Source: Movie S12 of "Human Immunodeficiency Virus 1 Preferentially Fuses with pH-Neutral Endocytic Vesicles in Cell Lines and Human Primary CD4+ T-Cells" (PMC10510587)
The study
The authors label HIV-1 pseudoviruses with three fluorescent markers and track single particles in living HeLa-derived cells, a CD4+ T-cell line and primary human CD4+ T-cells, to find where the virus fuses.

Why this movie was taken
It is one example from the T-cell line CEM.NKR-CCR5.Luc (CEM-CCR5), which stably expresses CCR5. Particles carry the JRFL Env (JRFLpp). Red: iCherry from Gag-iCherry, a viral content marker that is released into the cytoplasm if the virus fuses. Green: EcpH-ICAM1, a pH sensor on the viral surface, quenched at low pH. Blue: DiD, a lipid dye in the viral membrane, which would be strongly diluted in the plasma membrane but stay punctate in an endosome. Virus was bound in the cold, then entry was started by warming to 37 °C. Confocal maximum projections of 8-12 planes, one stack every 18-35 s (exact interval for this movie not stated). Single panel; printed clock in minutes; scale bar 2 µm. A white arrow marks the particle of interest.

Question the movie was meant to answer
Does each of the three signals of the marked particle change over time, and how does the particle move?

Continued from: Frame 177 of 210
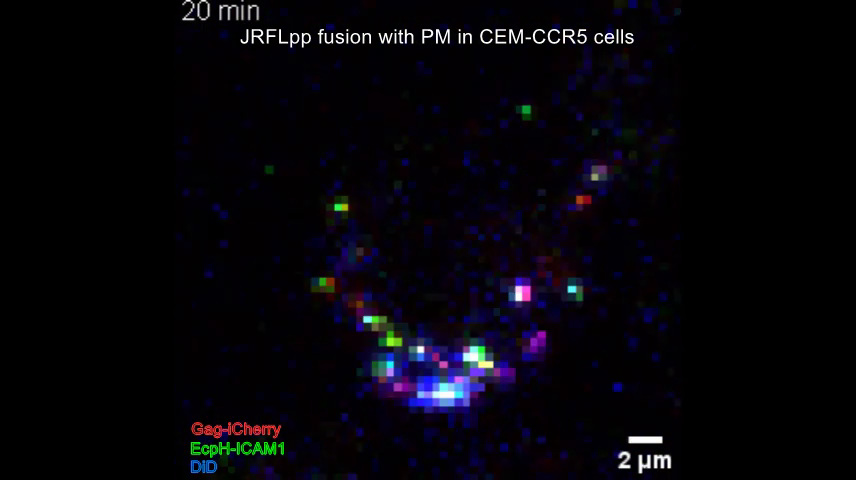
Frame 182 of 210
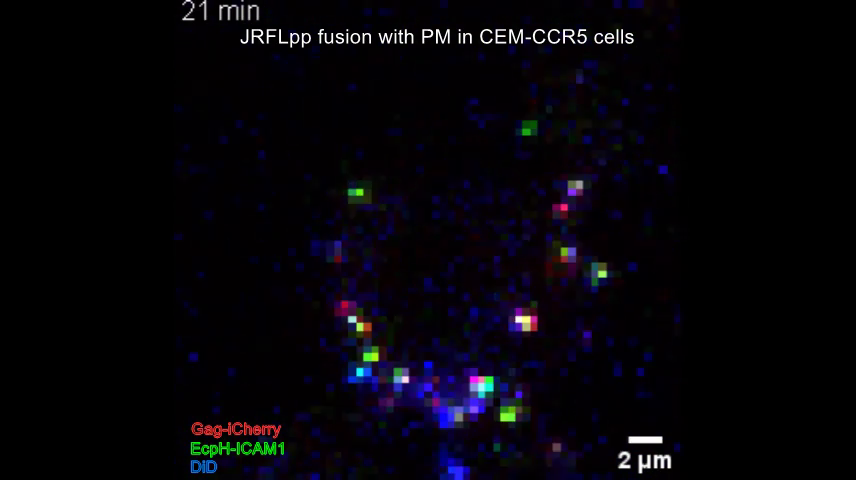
The EcpH-bright punctum on the marked virus's probable track still looks like a surface passenger, with no new fusion step. It moves about 1 µm inward early on, then stays almost put. Its neighbouring pair moves 1-1.5 µm inward too, so local T-cell retraction explains this better than uptake. The punctum shows little iCherry or DiD, but without a clean identity this cannot be called content release or lipid dilution. EcpH remains dim but persistent, arguing against strong acidification.

The far edge reverses its contraction. Its bright cluster holds at first, then abruptly breaks into separate puncta along a thin DiD-rich band, while an EcpH-rich virion lies farther out and DiD reappears beyond the edge. This recurrence fits a tail that extends and retracts, though defocus could contribute.

The interior cluster shifts about 1.5 µm toward the far edge, keeping all three signals. A near-flank virion moves outward, and the blurred iCherry area gives way to a sharper punctum with EcpH and DiD, probably through refocusing or a new arrival.

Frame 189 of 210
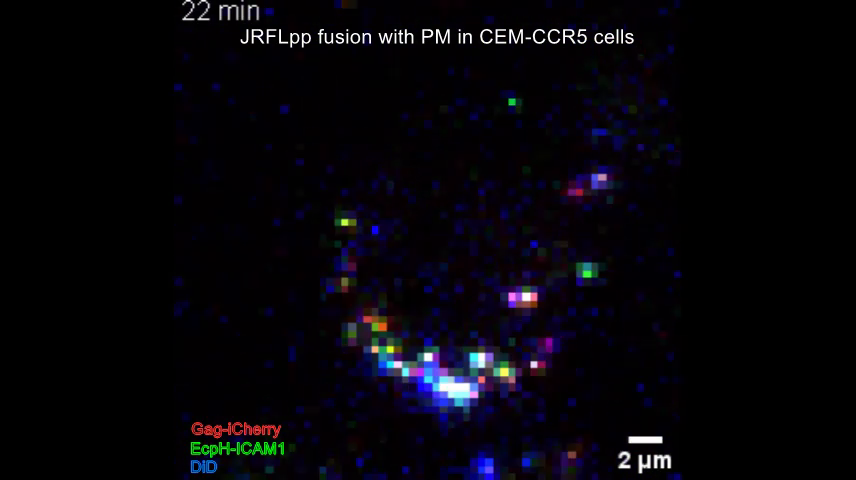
The EcpH-bright punctum on the marked virus's probable track still shows no new fusion step. It moves steadily outward by almost 2 µm, arguing further against committed uptake. EcpH-ICAM1 first brightens at 21 min, then becomes faint by 22 min; this swing, in a small punctum that passes through focus, fits defocus better than steady acidification. With iCherry and DiD already low, neither can reveal a fresh release or dilution. Its neighbours shift outward by about 1.5 µm and keep DiD and weaker iCherry.

The T cell contracts again at its far end. Virions on the opposite flank draw inward by about 1 µm, an EcpH-rich virion outside the far edge comes in by about 2 µm, and the loose DiD band gathers stepwise into a dense cluster with all three signals. DiD spots beyond the edge persist throughout, which weakens my earlier idea that a retracting tail delivers them; crowding of rim virions is more likely. The interior cluster moves back about 1.5 µm with this contraction, keeping all three markers.

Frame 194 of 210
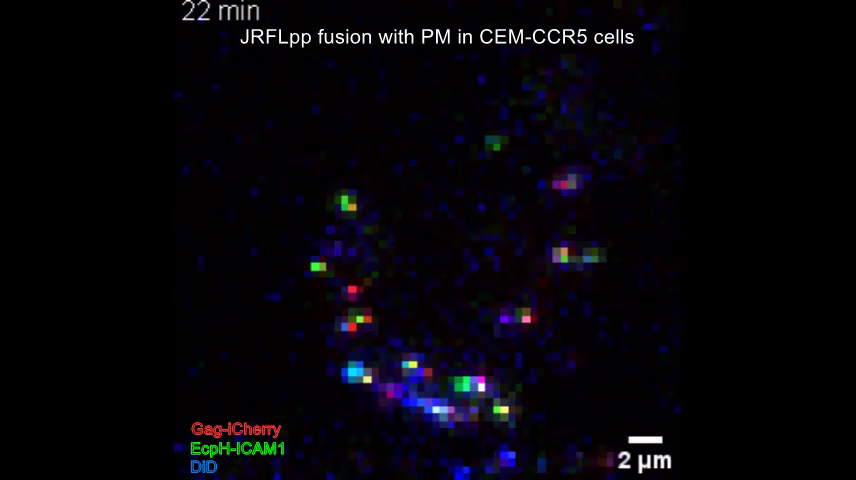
The EcpH-bright punctum on the marked virus's probable track moves back inward by about 2.5 µm in two steps, undoing its outward run, with no new fusion step. EcpH-ICAM1 dims midway but partly recovers, arguing against strong acidification. DiD over it is now no stronger than the surrounding noise, and iCherry stays low. Its neighbours draw inward by about 1-1.5 µm and nearly merge, so surface retraction probably explains part of the motion; diffusion or early uptake could add the rest.

The T cell relaxes at its far end. Virions there and on the opposite flank move outward by roughly 1-2 µm, and the dense cluster first shifts outward intact, then abruptly thins into separate puncta along a DiD-rich band. The interior cluster moves about 1 µm the same way and dims in its brighter member. A virion on the near flank shifts the other way, so stage drift cannot explain everything.

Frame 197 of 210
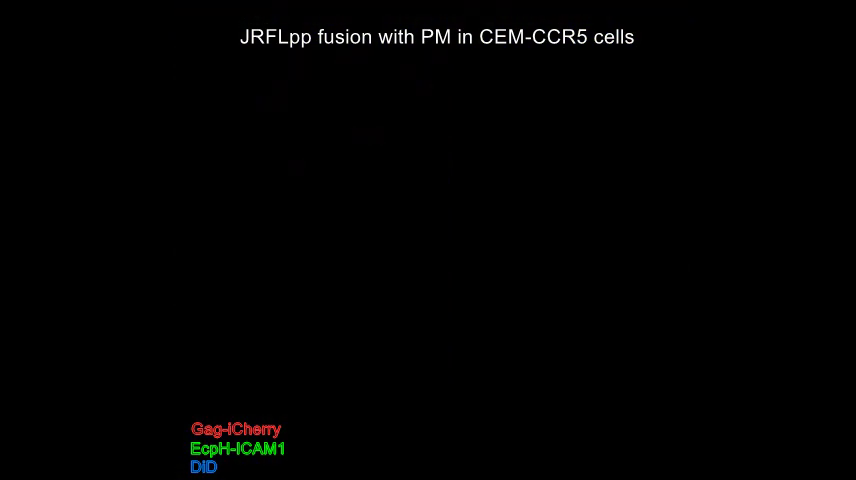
The T cell and its viruses show no biological change here: the last image at 22 min holds steady, then every virus, the background haze, the clock and the scale bar vanish together. Fusion, acidification or lipid dilution would change particular markers on particular virions, so this is a break in the recording, not simultaneous content release.

The last visible state is therefore the best evidence so far. Virions still line the T-cell rim as puncta, many with mixed markers, and the interior is still sparsely populated, so neither widespread fusion nor bulk uptake is apparent by 22 min. The EcpH-bright punctum on the marked virus's probable track was low in iCherry and mostly low in DiD from about 10 min, with persistent EcpH-ICAM1. Content release and lipid dilution at near-neutral pH, as in plasma membrane fusion, could produce this state. However, the close neighbour gained DiD, EcpH and some iCherry just as the punctum lost iCherry and DiD, so separation of overlapping virions is at least as likely.

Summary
HIV-1 enters when Env binds CD4 and then CCR5, and gp41 merges the viral and cell membranes. Plasma membrane fusion should release iCherry and dilute DiD without acidic quenching of EcpH-ICAM1. Fusion in a small endosome should release iCherry but leave DiD punctate, with EcpH dimmed if the endosome was acidic.

At 0 min, cold-bound viruses outlined a round T cell with a nearly empty interior. The marked virus carried DiD, iCherry and some EcpH, and an almost purely EcpH-labelled virion lay next to it. The two soon overlapped, so the three-marker spot followed from about 2 to 9 min was probably both together. Late in minute 9 that spot lost most iCherry, and one stack later most DiD, while EcpH persisted. At the same step the adjacent virion gained DiD, EcpH and some iCherry. The remaining EcpH punctum stayed low in iCherry. Its DiD stayed mostly low, with brief rises, mainly at 14, 15, 18 and 20 min.

Meanwhile the cell surface repeatedly extended and retracted, probably carrying its viruses. Far-edge viruses bunched and separated, most strikingly from 16 to 22 min. A faint interior punctum appeared at about 3 min and a brighter cluster persisted from 6-8 min. At 22 min the recording blanked out, without a biological event.

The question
The movie answers this only partly. Along the best-matching track, iCherry falls by about 70% and DiD to about a third at 9-10 min (frames 82-87) while EcpH persists. That is the pattern of the plasma membrane fusion stated in the title, and frame 104 shows it clearly. But the summed DiD of this spot and its neighbour stays almost constant and their summed iCherry falls by only about a fifth, whereas in the study's isolated plasma-membrane fusion example both markers also fall in the surroundings. The simplest reading is that the marked virion separated from the EcpH-rich one and moved to the neighbour with its labels largely intact. Fusion coinciding with arrival of another virion remains possible. EcpH dims late but fluctuates and gives no sign of strong acidification. The tracked particle stayed near the rim, moving back and forth and along the edge by about 1-2.5 µm, often with its neighbours, without sustained inward transport.

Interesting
1. The EcpH punctum stays compact for over 10 min with little iCherry or DiD. This would not by itself argue against fusion: EcpH-ICAM1 also stays punctate in the study's HeLa-derived example, and earlier work assumed that it diffuses out more slowly than content leaves through the pore (PMC4749635). An LFA-1 tether is an unlikely reason if the same construct was used, since it was described as carrying only the transmembrane fragment of ICAM-1 (PMC4749635). It may equally be a virion that never had the other labels. Confidence in either is low; sparse labelling, faster imaging and a fusion inhibitor would separate them.

2. Far-edge viruses repeatedly packed together and separated as the cell edge retracted and extended. Cortical contraction may gather receptor-bound virions at a uropod-like pole. I am fairly confident of reversible crowding, but not of its cause or of a uropod. Membrane and uropod markers with myosin or actin inhibitors would test it.

3. The interior cluster kept or regained EcpH for over 10 min. It may lie on the upper or lower cell surface, or in a near-neutral compartment. Persistence is moderately certain; location is unknown. Three-dimensional stacks with a membrane marker, an external acid pulse to quench exposed EcpH, and endocytosis inhibition would distinguish these.

